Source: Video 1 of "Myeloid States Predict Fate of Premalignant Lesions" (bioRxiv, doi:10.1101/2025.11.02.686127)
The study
The authors give LysM-Cre; mT/mG mice the carcinogen 4NQO in drinking water (50 µg/mL, 16 weeks, then plain water to week 24). They image the ventral tongue of living, anaesthetised mice by two-photon microscopy, following the same lesions over weeks and classing them by volume as progressing, stable or regressing.

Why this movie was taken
The biweekly scans give only snapshots, so short time-lapses were added to see live cell behaviour. This one shows a lesion labelled progressing. Green (mG) is membrane GFP in LysM-Cre-expressing myeloid cells; red (mT) is membrane TdTomato in other cells, showing tissue architecture; cyan is second harmonic signal from collagen. Single panel. The printed clock (min:s) runs from 0:00 to 9:42; distinct frames are about 19 s apart. Time-lapse stacks were 49 sections at 1.5 µm (72 µm deep); whether a slice or projection is shown is not stated. No scale bar.

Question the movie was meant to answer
How are the myeloid cells arranged and shaped in and around this lesion, and do they move or change shape over about ten minutes?

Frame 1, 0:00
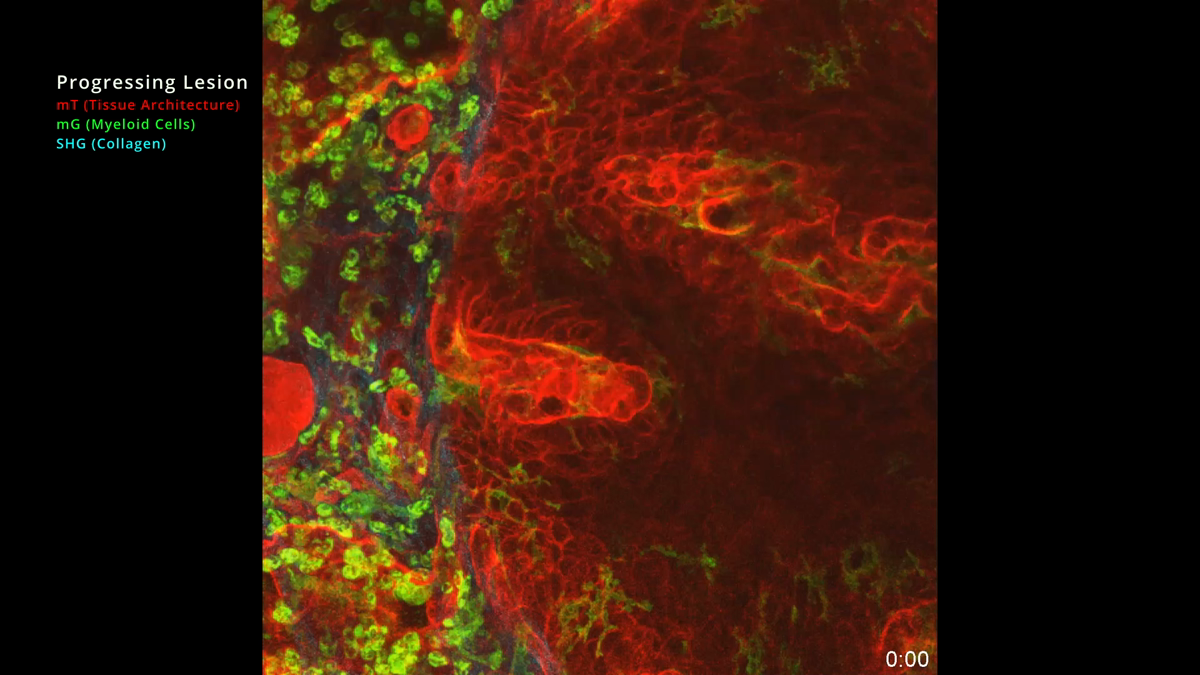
This is a carcinogen-induced tongue lesion in a living mouse, where an expanding epithelium meets a stroma packed with immune cells. LysM-Cre permanently switches a cell from membrane TdTomato to membrane GFP. In other tissues it marks neutrophils, monocytes, macrophages and some dendritic cells, so the label gives lineage rather than exact identity.

TdTomato outlines a broad, tightly packed epithelium, and a thin collagen band separates it from the stroma. Brightly outlined tongues of tissue, probably vascularised stromal cores, project into or lie within the epithelium. Ring-like profiles in the stroma are probably small vessels; the large, evenly filled TdTomato body is harder to identify.

The myeloid cells already fall into two arrangements. In the stroma they are numerous, compact and rounded, and crowd around vessel-like profiles and along the collagen boundary. Many show dark, sometimes lobed-looking interiors where membrane GFP is excluded; with their shape, this suggests neutrophils among them, though no specific marker confirms it. Within the epithelium, GFP cells are sparse and branched, with processes between epithelial cells, resembling Langerhans cells or intraepithelial macrophages.

Neutrophils typically crawl several micrometres per minute, whereas resident branched cells mostly stay put and extend processes. Ten minutes should distinguish these behaviours; one frame cannot show whether any cell is moving or crossing the boundary.

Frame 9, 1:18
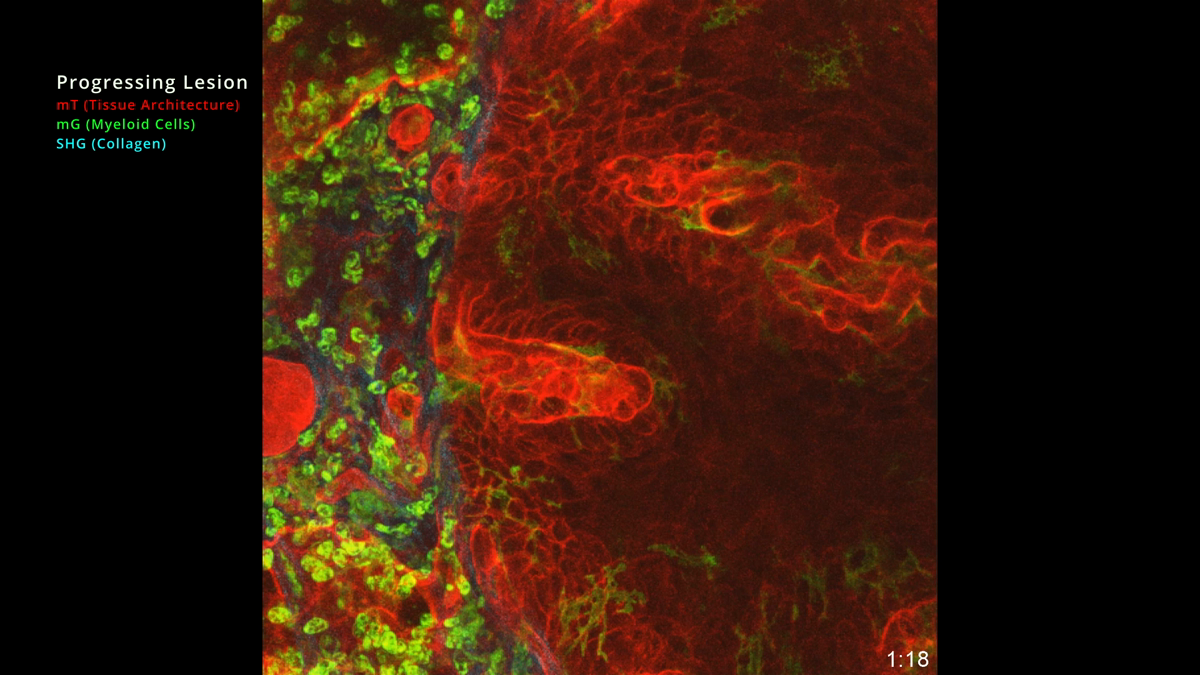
The two myeloid populations are already behaving differently. In the stroma, many compact GFP cells change outline and shift locally within 78 s, while the epithelium and collagen band hold their positions. The clearest case is just above the large TdTomato body, where one cell stretches, travels about one and a half cell diameters and joins neighbours in a loose group of rounded and bent profiles. Others, such as the isolated cell midway across the stroma, mainly reshape in place, so motility is uneven and shows no shared direction toward the epithelium.

This speed fits amoeboid crawling, probably driven by actin remodelling and cortical contraction. It suits neutrophils, but motile monocytes or stromal dendritic cells remain possible.

A faster movement appears too: at 1:18 a diffuse GFP profile fills the vessel segment just below the vessel-like ring, where none was visible before. A cell carried in blood would look like this, which supports reading the ring as a perfused vessel.

The branched intraepithelial cells keep their positions but work their processes: the largest draws in the thin tip of one arm. That is probing from a fixed site. No GFP cell can be followed across the collagen boundary.

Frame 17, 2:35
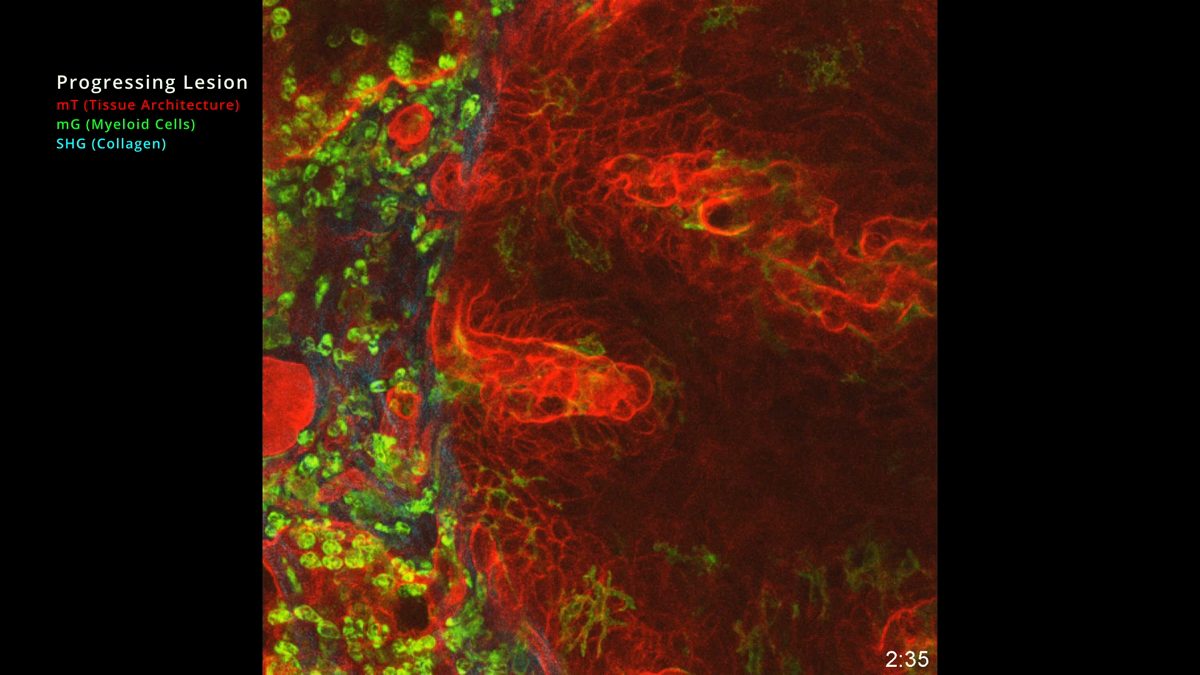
The stromal myeloid cells keep crawling and reshaping, and one can be followed with fair confidence. Above the large TdTomato body, an elongated GFP cell travels nearly two cell diameters in 77 s, away from that body and roughly parallel to the collagen band. Its neighbours pull into bent and lobed profiles, while the bright cluster below the vessel-like ring changes outline without leaving, so migrating and stationary cells sit side by side. In the ring itself, a GFP cell settles against the inner wall by 1:56 and stays, as expected of a leukocyte adhering in a perfused vessel.

The lower compartment behaves differently: its GFP cells reshuffle from stretched rows into a tight group of rounded cells. A bright TdTomato line borders them, so this may be a venule holding adherent or rolling leukocytes. Flow is not demonstrated there, and individual cells cannot be matched.

The branched intraepithelial cells keep their sites, but their arms are not fixed. In the largest one, the arm reaching away from the collagen band shortens by roughly a third while a new side process grows out. This strengthens the case for resident cells that actively sample their surroundings. I see no crossing into the epithelium.

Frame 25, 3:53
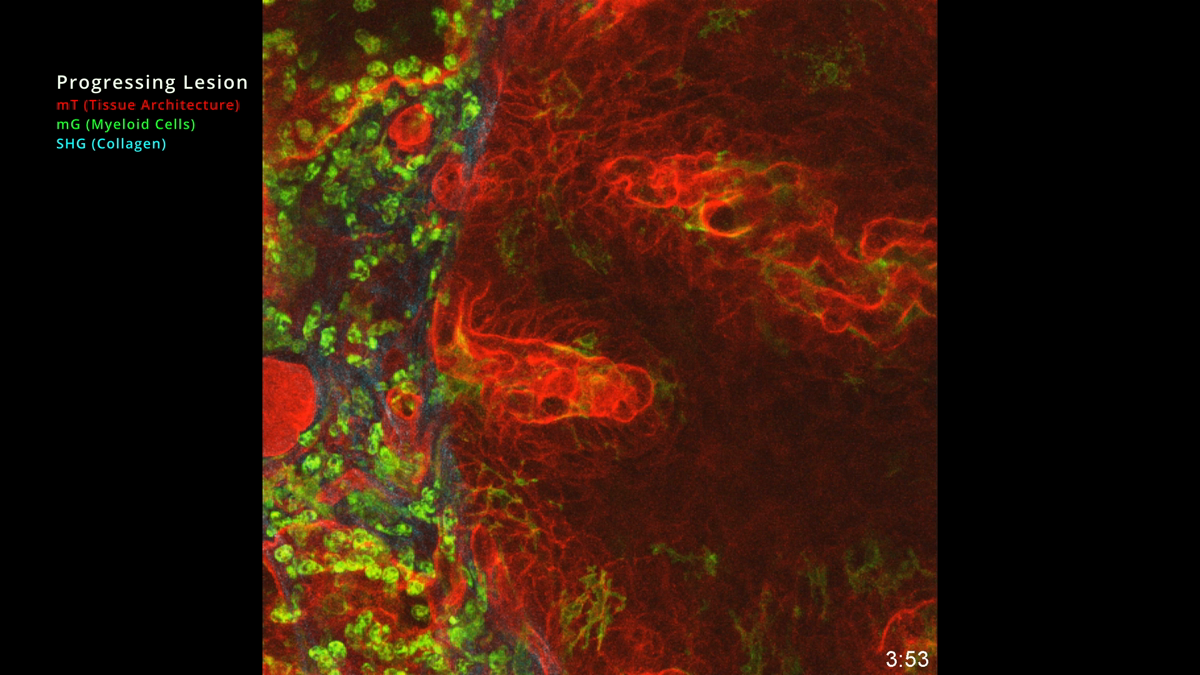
The stromal myeloid cells crawl without a shared direction. Above the large TdTomato body, the same elongated GFP cell reverses, coming back toward that body by about one and a half cell diameters and stretching into a dumbbell with a narrow waist on the way. Reversal suggests local searching more than directed migration. The waist probably reflects squeezing between matrix fibres, with the nucleus limiting passage. The cluster below the vessel-like ring loosens and dims slightly, though some cells may have left the imaged depth.

Two vascular sites gain cells. In the ring, a second GFP cell appears on the opposite side of the lumen by 3:53 while the first stays, and in the farther projecting core a GFP cell appears by about 3:30. In the lower compartment, rounded GFP cells regroup along the TdTomato border and one sits in a previously dark gap. This still suits a venule with loosely adherent leukocytes.

The epithelium is not static either. A branched GFP cell close to the collagen band draws in its processes and loses about two fifths of its visible area, while adjacent branched profiles stay sharp, so a focus change is an unlikely explanation. The largest branched cell withdraws its new side process. No crossing is visible.

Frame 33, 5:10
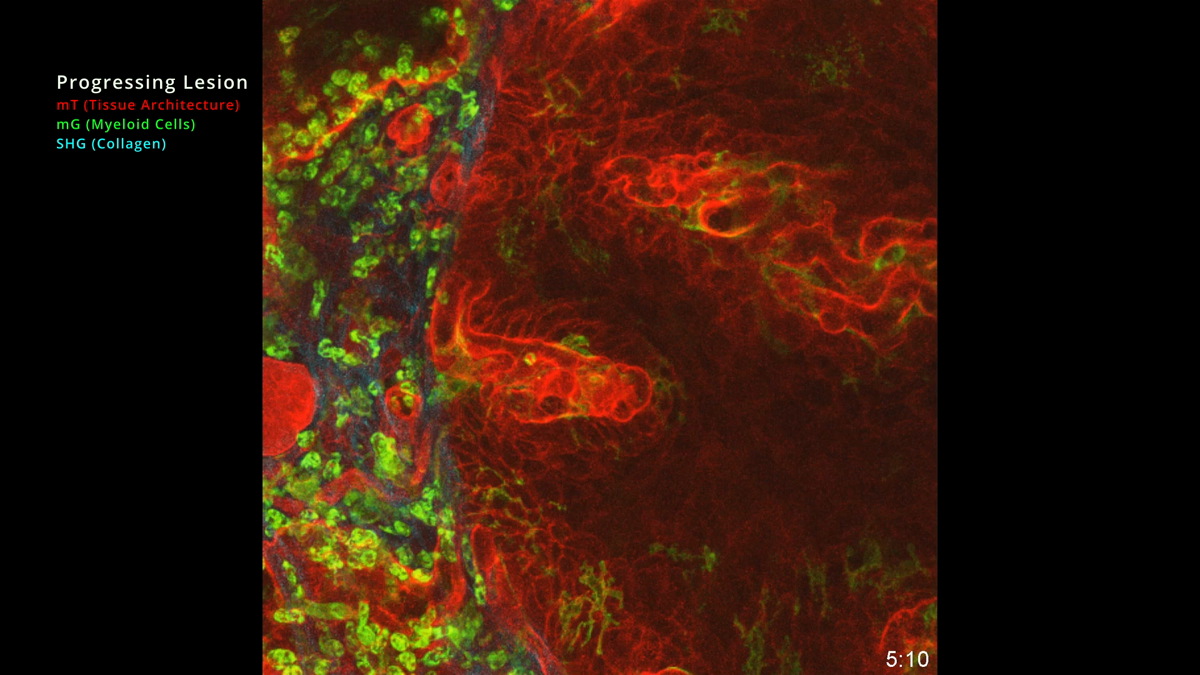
The stromal myeloid cells keep patrolling locally, and more of them turn up in the projecting cores and at the epithelial border. Above the large TdTomato body, the elongated GFP cell moves away again by about one cell diameter, while its neighbours draw into a linked row, so adjacent cells follow separate paths. Below the vessel-like ring, GFP cells condense into one bright mass; contact, retention or overlap could explain this. Both GFP cells inside the ring hold their places.

In the nearer core a small bent GFP cell appears at 4:51 and rounds up by 5:10. In the farther core the cell already present remains, with other GFP profiles beside it. If the cores contain capillary loops, these could be leukocytes from blood; crawling in from another depth is equally possible. Neither core lies within the epithelium proper.

Near the lower compartment, an elongated GFP cell crawls up along the epithelial face of a collagen strand, the closest approach to the epithelium so far, but it stays beside the strand and is not seen to pass through it.

The branched cell near the band continues to retract, to about a quarter of its starting area, so it has rounded down or left the plane. Other branched cells keep their sites.

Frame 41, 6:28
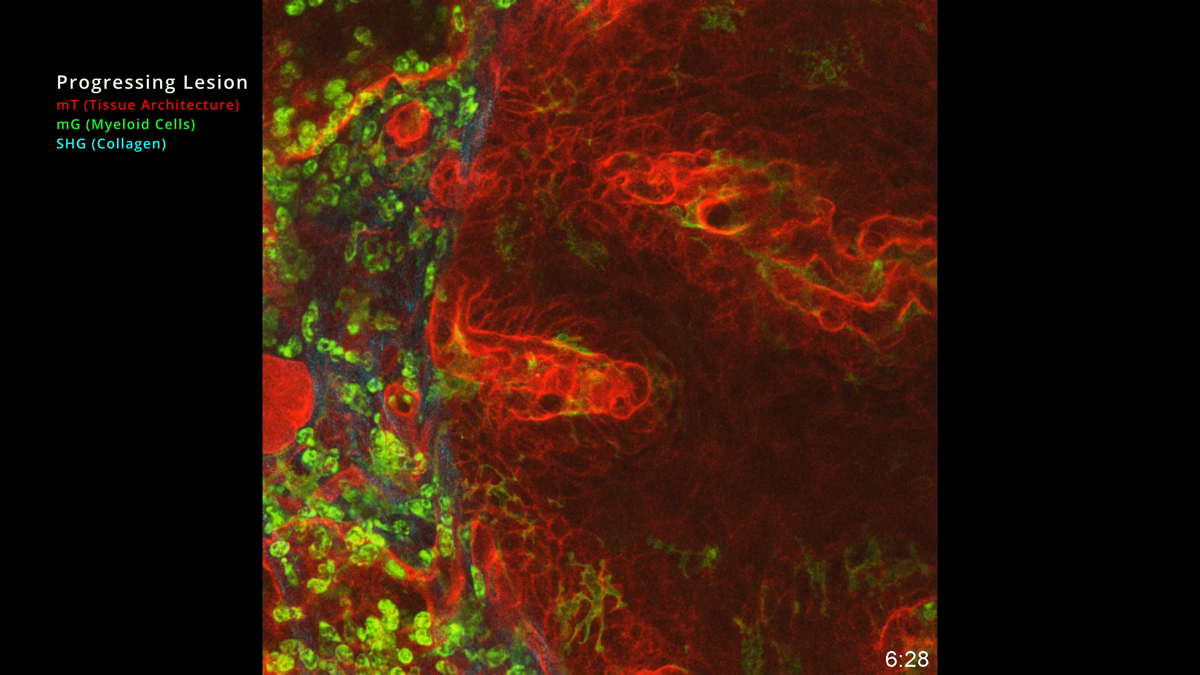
The lower compartment behaves more like a perfused venule than like tissue being crawled through. Stretched GFP profiles disappear within about 40 s, clearing its middle, and rounded cells then begin to move back in. Cells below and along the TdTomato border remain, so the compartment redistributes its leukocytes without emptying. The stretched profiles may partly be moving cells smeared during scanning. At the opposite end of the stroma, a second large lumen with a TdTomato wall shows the same biology: rounded GFP cells form a bead-like row along its wall, which becomes more fully lined, as expected of leukocytes adhering to inflamed endothelium. Beside the collagen band, a narrow channel is packed end to end with GFP cells, possibly a capillary or small venule.

Above the large TdTomato body, the elongated cell returns by just over one cell diameter, again suggesting local searching. The cluster below the vessel-like ring becomes visibly multi-rounded, fitting packed leukocytes or a macrophage with engulfed material.

In the ring, both GFP cells still hold to the wall; in the nearer core, the small cell turns angular but stays. These favour arrest over passage. At the epithelial border, the crawling cell rounds up and stops. The largest branched cell sends out a new arm, and no crossing is visible.

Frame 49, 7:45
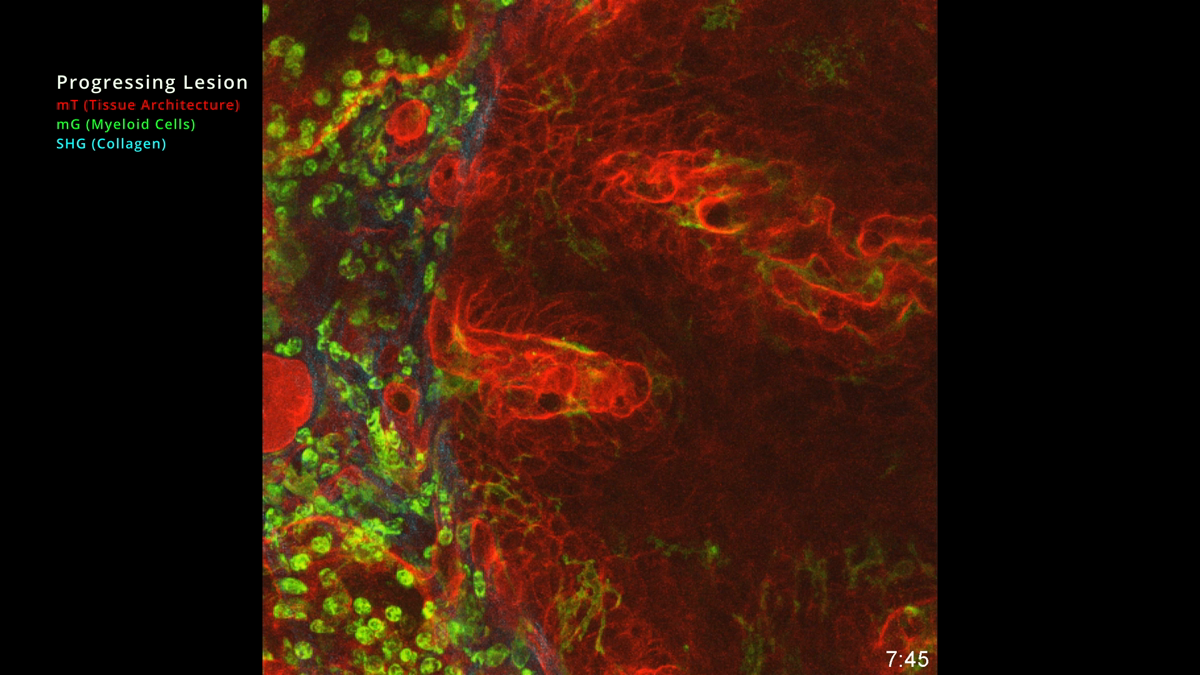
Myeloid cells now leave two places where they had paused, which supports intravascular traffic. The two GFP cells that had held to the wall of the vessel-like ring for minutes are both gone by 6:47; one diffuse GFP profile lies in the lumen at that moment, and then the lumen is empty while its TdTomato wall stays. The simplest reading is detachment into flow. The small GFP cell in the nearer core is also gone by 7:07, after about two minutes, so its arrest was temporary, though it may have left the imaged depth. At 7:07 only, a faint GFP profile appears inside an oval vessel-like structure at the epithelial border, as a passing cell would.

After another brief smear, the middle of the lower compartment fills with separate, rounded GFP cells. This suits weakly adherent leukocytes in fluctuating venular flow. The packed channel beside the collagen band thins to a single row and its lower end begins to clear, so its cells were held only for a time.

In the tissue outside, GFP cells instead elongate. Several bridge the gap between the large TdTomato body and the cluster below the ring. They may be joining or leaving it. Branched intraepithelial cells keep their sites while extending and reshaping arms, without visible boundary crossing.

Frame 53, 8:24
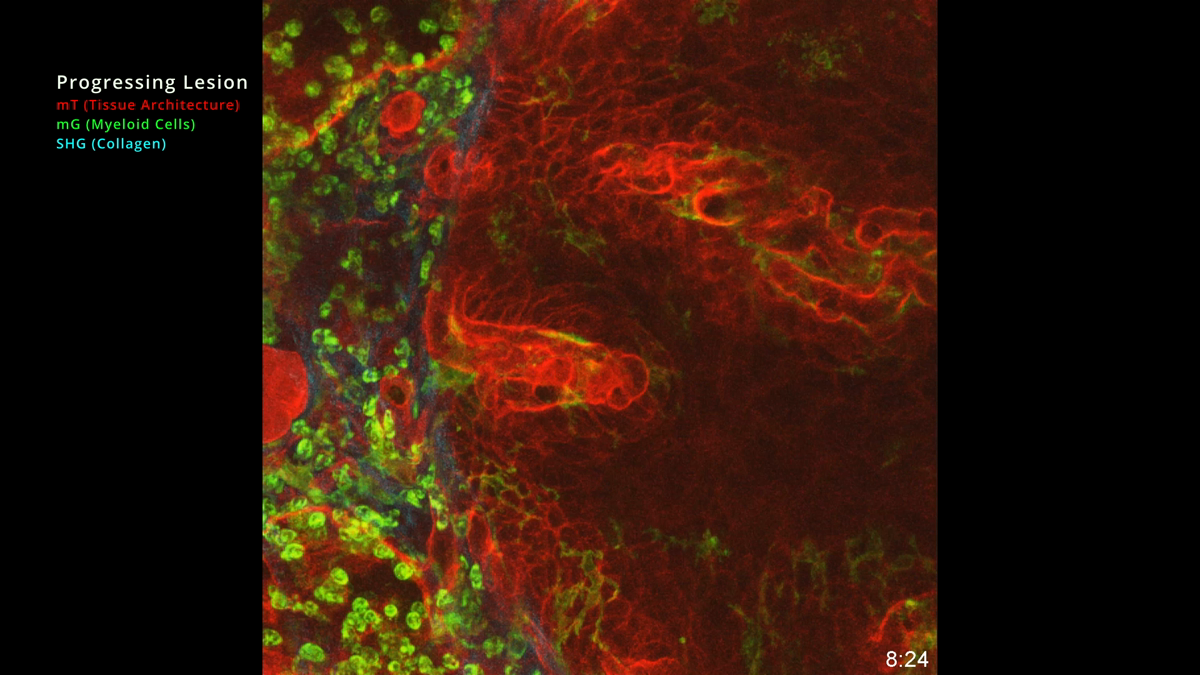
The stromal myeloid cells look shorter and rounder. Above the large TdTomato body, the stretched GFP cells shorten into rounded or two-lobed forms, and the pair at that body's edge, still there at 8:05, is missing at 8:24. Below the vessel-like ring, the bright mass opens into separate cells with dark interiors, so much of it was probably packed leukocytes rather than one large macrophage. Because cells outside the presumed venule also round up, shape alone does not separate blood from tissue cells.

The channel beside the collagen band loses its lower cells, leaving an open lumen between TdTomato walls with only a few GFP cells above. Passage after temporary holding fits better than lasting retention.

The lower compartment is calmer, with no smeared profiles. One rounded cell keeps its place on the TdTomato border throughout, and several interior cells hold station late on, as expected if wall adhesion coincides with slow or paused flow.

All tissue shifts together by about half a cell diameter, which is not migration. The TdTomato pattern of the stroma also begins to change more than that of the epithelium, so the plane there is probably shifting and some losses may be optical. The branched intraepithelial cells keep their sites, and I see no crossing.

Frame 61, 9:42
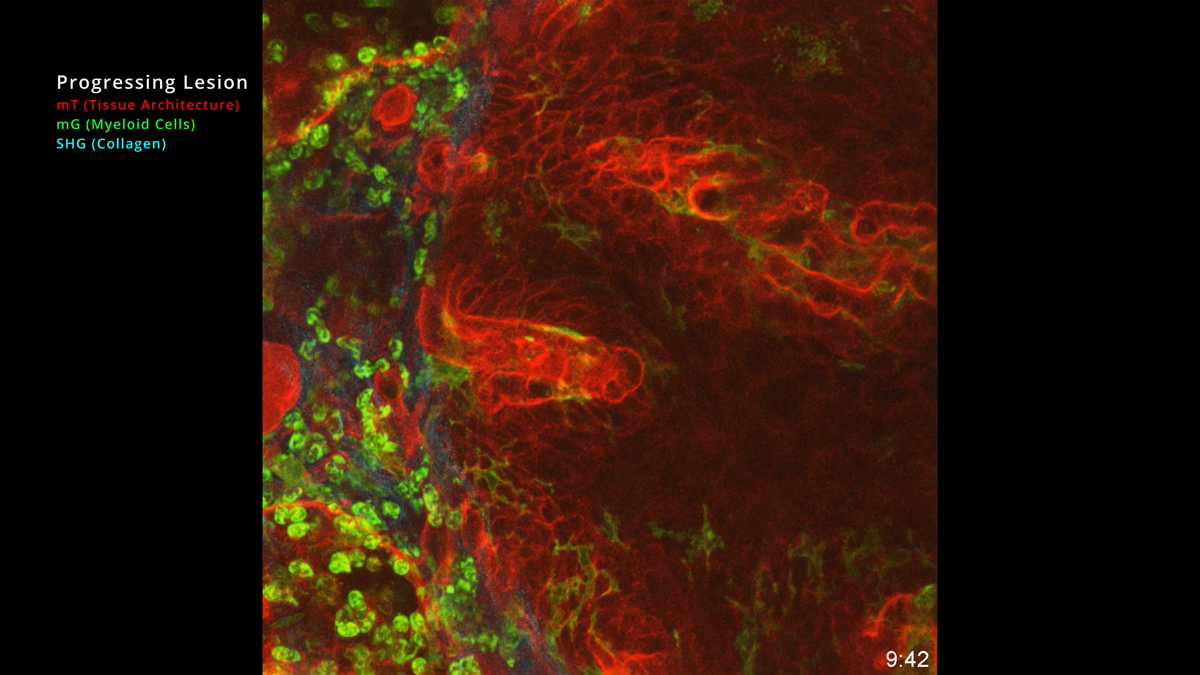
The lower compartment's slow spell lasts until about 9:03, with most interior cells still holding station; flattened GFP profiles then return on one side and the cells reshuffle, ending as a loose group around a dark interior. One rounded cell keeps its place on the TdTomato border throughout, so firm wall adhesion beside intermittently moving neighbours remains the best reading of this probable venule.

Outside it, myeloid cells gather around the vessel-like ring: a bright GFP cell appears on its epithelial side by 9:03 and others sit along the opposite edge, while the lumen stays empty. They may have crawled along the vessel; emergence through its wall is not seen. The cluster below repacks into a bright band, and isolated cells midway across the stroma disappear. The imaged stroma drifts by another half cell diameter and its TdTomato pattern keeps changing, so these gains and losses may partly reflect depth.

The rounded GFP cell between the collagen strand and the oval vessel-like profile, which had crawled there minutes before, stays put to the end. It has stopped at the border without being seen to cross. Branched intraepithelial cells keep their sites while moving their arms. Over ten minutes, stromal cells crawl or exchange in probable vessels without visible invasion, while most intraepithelial cells probe from fixed positions.

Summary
This carcinogen-induced tongue lesion keeps LysM-lineage myeloid cells in separate compartments with different behaviours. Compact GFP cells crowd the stroma beneath a thin collagen band, and sparse branched cells sit among TdTomato-outlined epithelial cells.

Stromal cells crawl and reshape from the start. Above the large TdTomato body, one elongated cell moves away by 2:35, back by 3:53, away by 5:10 and back by 6:28, one to two cell diameters each time, suggesting local searching.

Other cells are probably in blood. Two GFP cells hold to the wall of a vessel-like ring, from 1:56 and about 3:50, and both are gone by 6:47. A narrow channel beside the collagen packs with cells by about 4:12, then largely clears its lower end by 8:24. Two large compartments with TdTomato walls hold rounded cells that reshuffle or line the wall. A cell stays in a projecting core from 4:51 to 6:47.

Branched cells mostly keep their sites but extend and retract arms; one near the collagen shrinks to about a quarter of its visible area by 5:10. Another GFP cell crawls to the epithelial border by about 5:30 and stops. No cell is seen crossing into epithelium.

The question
The movie answers this largely. Arrangement is clear from 0:00: stromal myeloid cells are dense, compact and often lobed, near vessels and collagen, while intraepithelial cells are sparse and branched. Both change over ten minutes, differently: stromal cells change position and shape, and branched cells mainly move their processes.

Absolute speed and individual fate are less certain: cells are crowded, frames are about 19 s apart and there is no scale bar. From about 8:00 the tissue shifts and the stromal plane changes, so late appearances and losses are weak evidence. Vessel identity rests on shape and behaviour, GFP cannot identify cell types, and one lesion cannot link these behaviours to progression.

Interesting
1. Leukocytes appear to arrest and let go inside probable vessels: the ring's two cells stay for minutes, then vanish together, and one rounded cell stays on the lower compartment's wall from 7:26 to 9:42. Inflamed venules may be supplying the lesion. I am moderately confident; intravenous dextran, CD31 and Ly6G labelling, then selectin or integrin blockade, would test it.

2. Branched intraepithelial cells are stationary but busy. In the largest, one arm loses about half its length over five minutes while other processes grow out. In normal mouse ear skin, Langerhans cells were sessile with almost completely immobile dendrites [PMC2583051], so this may be heightened sampling by activated Langerhans cells or by monocyte-derived cells. Movement of arms is well supported; identity and purpose are not. Langerin and MHC II staining, labelled antigen uptake, and comparison with untreated tongue and regressing lesions would test it.

3. The cluster below the ring loosens and repacks, possibly a perivascular hub that exchanges neutrophils around a resident cell. Confidence is low, because overlap and depth shifts could mimic it. Faster volumetric tracking, macrophage co-labelling and blockade of LTB4 or CXCR2 signalling would help.

